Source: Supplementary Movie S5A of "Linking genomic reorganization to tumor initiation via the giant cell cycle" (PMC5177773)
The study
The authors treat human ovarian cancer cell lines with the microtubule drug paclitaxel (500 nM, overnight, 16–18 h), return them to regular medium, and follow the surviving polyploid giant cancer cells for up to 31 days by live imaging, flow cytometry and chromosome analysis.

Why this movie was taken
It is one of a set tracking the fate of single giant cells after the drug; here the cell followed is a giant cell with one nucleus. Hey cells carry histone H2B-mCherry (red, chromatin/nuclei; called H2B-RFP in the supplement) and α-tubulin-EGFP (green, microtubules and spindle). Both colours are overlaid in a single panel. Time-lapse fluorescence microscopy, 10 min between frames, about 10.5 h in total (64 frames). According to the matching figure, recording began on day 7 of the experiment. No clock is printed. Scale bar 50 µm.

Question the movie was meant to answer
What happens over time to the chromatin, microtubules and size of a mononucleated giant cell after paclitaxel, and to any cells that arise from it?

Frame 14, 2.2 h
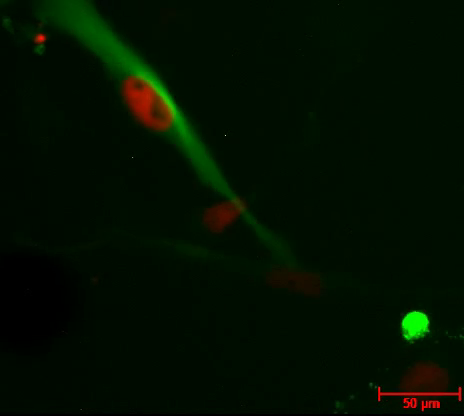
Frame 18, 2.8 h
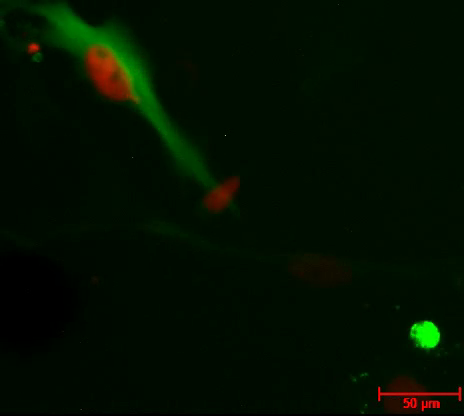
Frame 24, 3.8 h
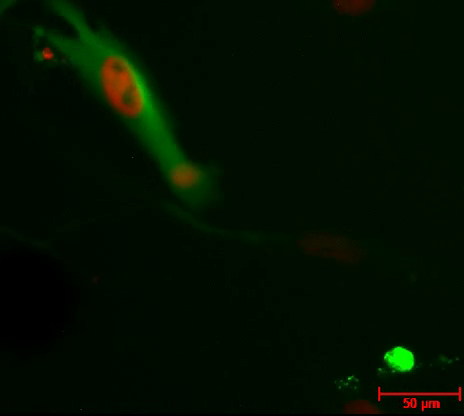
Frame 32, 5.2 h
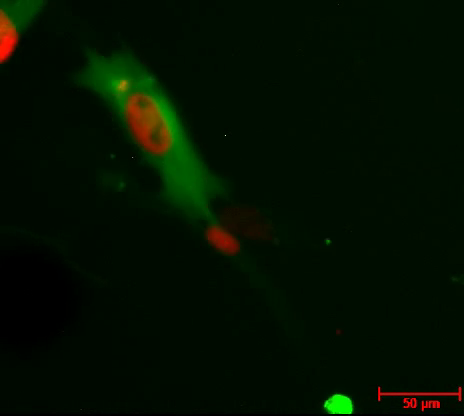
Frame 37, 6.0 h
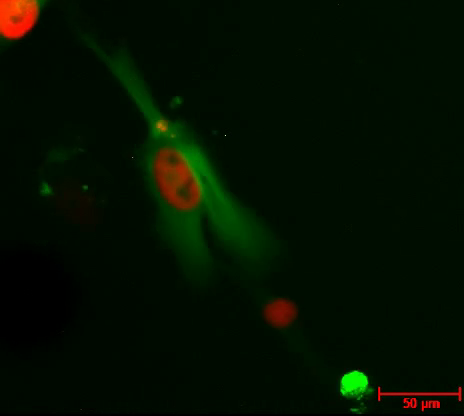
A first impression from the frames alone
The body starts as a compact bead and expands into a normal-looking nucleus within about an hour or two: possible release of an internalised or trapped cell. Seen: the bead is about 6 µm and bright at 3.2 h, about 15 µm and rounder by 3.8 h, and a 22 by 12 µm oval beyond the giant by 5.2 h. Known: nuclei squeezed through tight spaces become narrow and re-expand, and living cells can leave a host after cell-in-cell internalisation (entosis or emperipolesis). Inference: a cell enclosed or pinned by the giant and released when the rear recoiled would explain the absence of a visible approaching neighbour, the unchanged H2B of the giant and the later viability. A decondensing bud or defocus are alternatives.

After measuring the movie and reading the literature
Supposed giant-cell bud may be a passing neighbour
In one filmed giant cancer cell, and in one other from the same study, a small nucleus said to bud off appears as extra chromatin signal while the giant loses none that could be measured, which fits a separate cell coming out from over or under the giant better than a bud, though no such cell was seen arriving.

The decisive test, mixed-colour cells with a membrane marker in z-stacks, cannot be run on this movie, and no approaching cell was seen. What follows concerns two giants.

The reader saw a small chromatin body become a normal nucleus and suggested release of a trapped or internalised cell. The body is there. It starts as a point at the giant nucleus's tip in frame 17, is a bright bead in frame 20, a 10x9 µm disc in 21, 15x13 µm in 23 and 23x13 µm in 32, with a dip in between. Its visible H2B climbs too, from 18k to 62k, so this is not simple unpacking. Focus matters: an isolated neighbour swung by up to 50% in a single frame.

A bud should take chromatin from the mother. The giant read 204.2k before (sd 1.5), 215-224.5k while the body touched it, and 207.1k afterwards with the body counted apart. One nucleolar hole, at the end where the body emerged, filled in for those four frames and reopened. The simplest reading is that something lay over or under the nucleus. Once clear, the new cell's tubulin signal was near background, like its neighbours, and far below the giant's. It later divided into two nuclei of 43-45k each.

The movie has its own control: another dim neighbour crosses the giant's outline in frames 32-36 and leaves, moving up to 42 µm in 10 minutes.

Of two other independent budding movies, one repeats it. In S3A (Fig 2c) the giant's own nuclei stay constant (ratios 1.02, 1.05) while the corner with the 'buds' gains 86k in one 10-minute step, then 103k; control steps gave -1k and +4k. S6A is inconclusive.

So 'a separate cell' is supported for these events, not proven. Internalisation is not supported: no dark ring in the tubulin around the body, no crescent nucleus, no earlier excess. Against my reading: the body begins as a tail at the tip itself; the nearest frame edge is about 60 µm away, more than one observed step; very small early losses would escape; and photometry is on compressed 8-bit widefield data.

The paper reports the same bead, growth and division as budding (Fig 2d), and its fixed-cell Fig 4 supports budding independently. Nearest other work reports both budding and entosis in giants; exit of trapped cells is known. What is left as new is only that chromatin bookkeeping in two published events does not show the mother giving anything up.

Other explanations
1) True nuclear bud (authors' reading), about 25%. For: begins as a point and tail at the tip, no visible approach, and fixed giants show lamin-positive small nuclei and chromatin threads (Fig 4B). Against: giant 204.2k before and 207.1k after, while the body already holds 18k at separation and over 60k later; nucleolar hole fills and reopens; emerged cell far poorer in tubulin signal than its supposed mother; S3A's step gain with its own nuclei constant. Caveats: a thin daughter looks dim in tubulin; chromatin not in focus before could look like gain.
2) Internalised cell released (entosis, emperipolesis), about 10%. For: body within the tubulin outline at f21-24. Against: green is highest over the body and falls smoothly outwards (median 103 to 73 from 0 to 15-18 px in f21; 91 to 72 in f23), no dark vacuole-like ring; no crescent giant nucleus; no excess before f17. A thin rim in a widefield image could be missed.
3) Pure defocus of a constant object, about 3% as the whole story; it certainly contributes (f19 dim, f20 bright).
4) A nucleus squeezing through a gap and re-expanding: compatible with the best explanation, not separable here.

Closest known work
PMC5177773 (opened): the source; same event, read as budding. PMC9957731 (opened, passages; nearest other): live imaging of polyploid giants with LCK-GFP membrane and H2B-mCherry, reports both nuclear budding into an internal cell and entosis; does not test whether an emerging nucleus was already a separate cell. PMC8885815 (opened, passages): reversible entrapment and exit of an H2B-mCherry cell in two-colour co-culture; different cells, no giants. PMC8534218 (opened, passages): review; engulfed cells can survive 12 h or more, divide or escape. PMC9632905, PMC5624876, PMC11394378 (abstracts/search text only): senescent tumour cells engulfing others; entosis stages; amitosis commentary. LEFT AS NEW, within the few searches made: an H2B-bookkeeping check of two published budding events that comes out additive. Cells overlapping, and cells escaping from cells, are both already known.

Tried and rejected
A check gave no output and was rerun smaller. Registration with the later template f22 drifted in gain (0.90-1.00), so f16 is used. A fixed-box focus control in S3A failed because the cluster moves into the box (67k to 93k at f121); replaced by alignment on the giant's own nuclei. S3A late ratios (0.72-0.96 at frames 157-163) are not used: nuclei rearrange. S3A scale-bar objects test only display scaling, not focus. S6A inconclusive. No approaching cell in amplified frames 1-20. Saturation does not explain the rise.

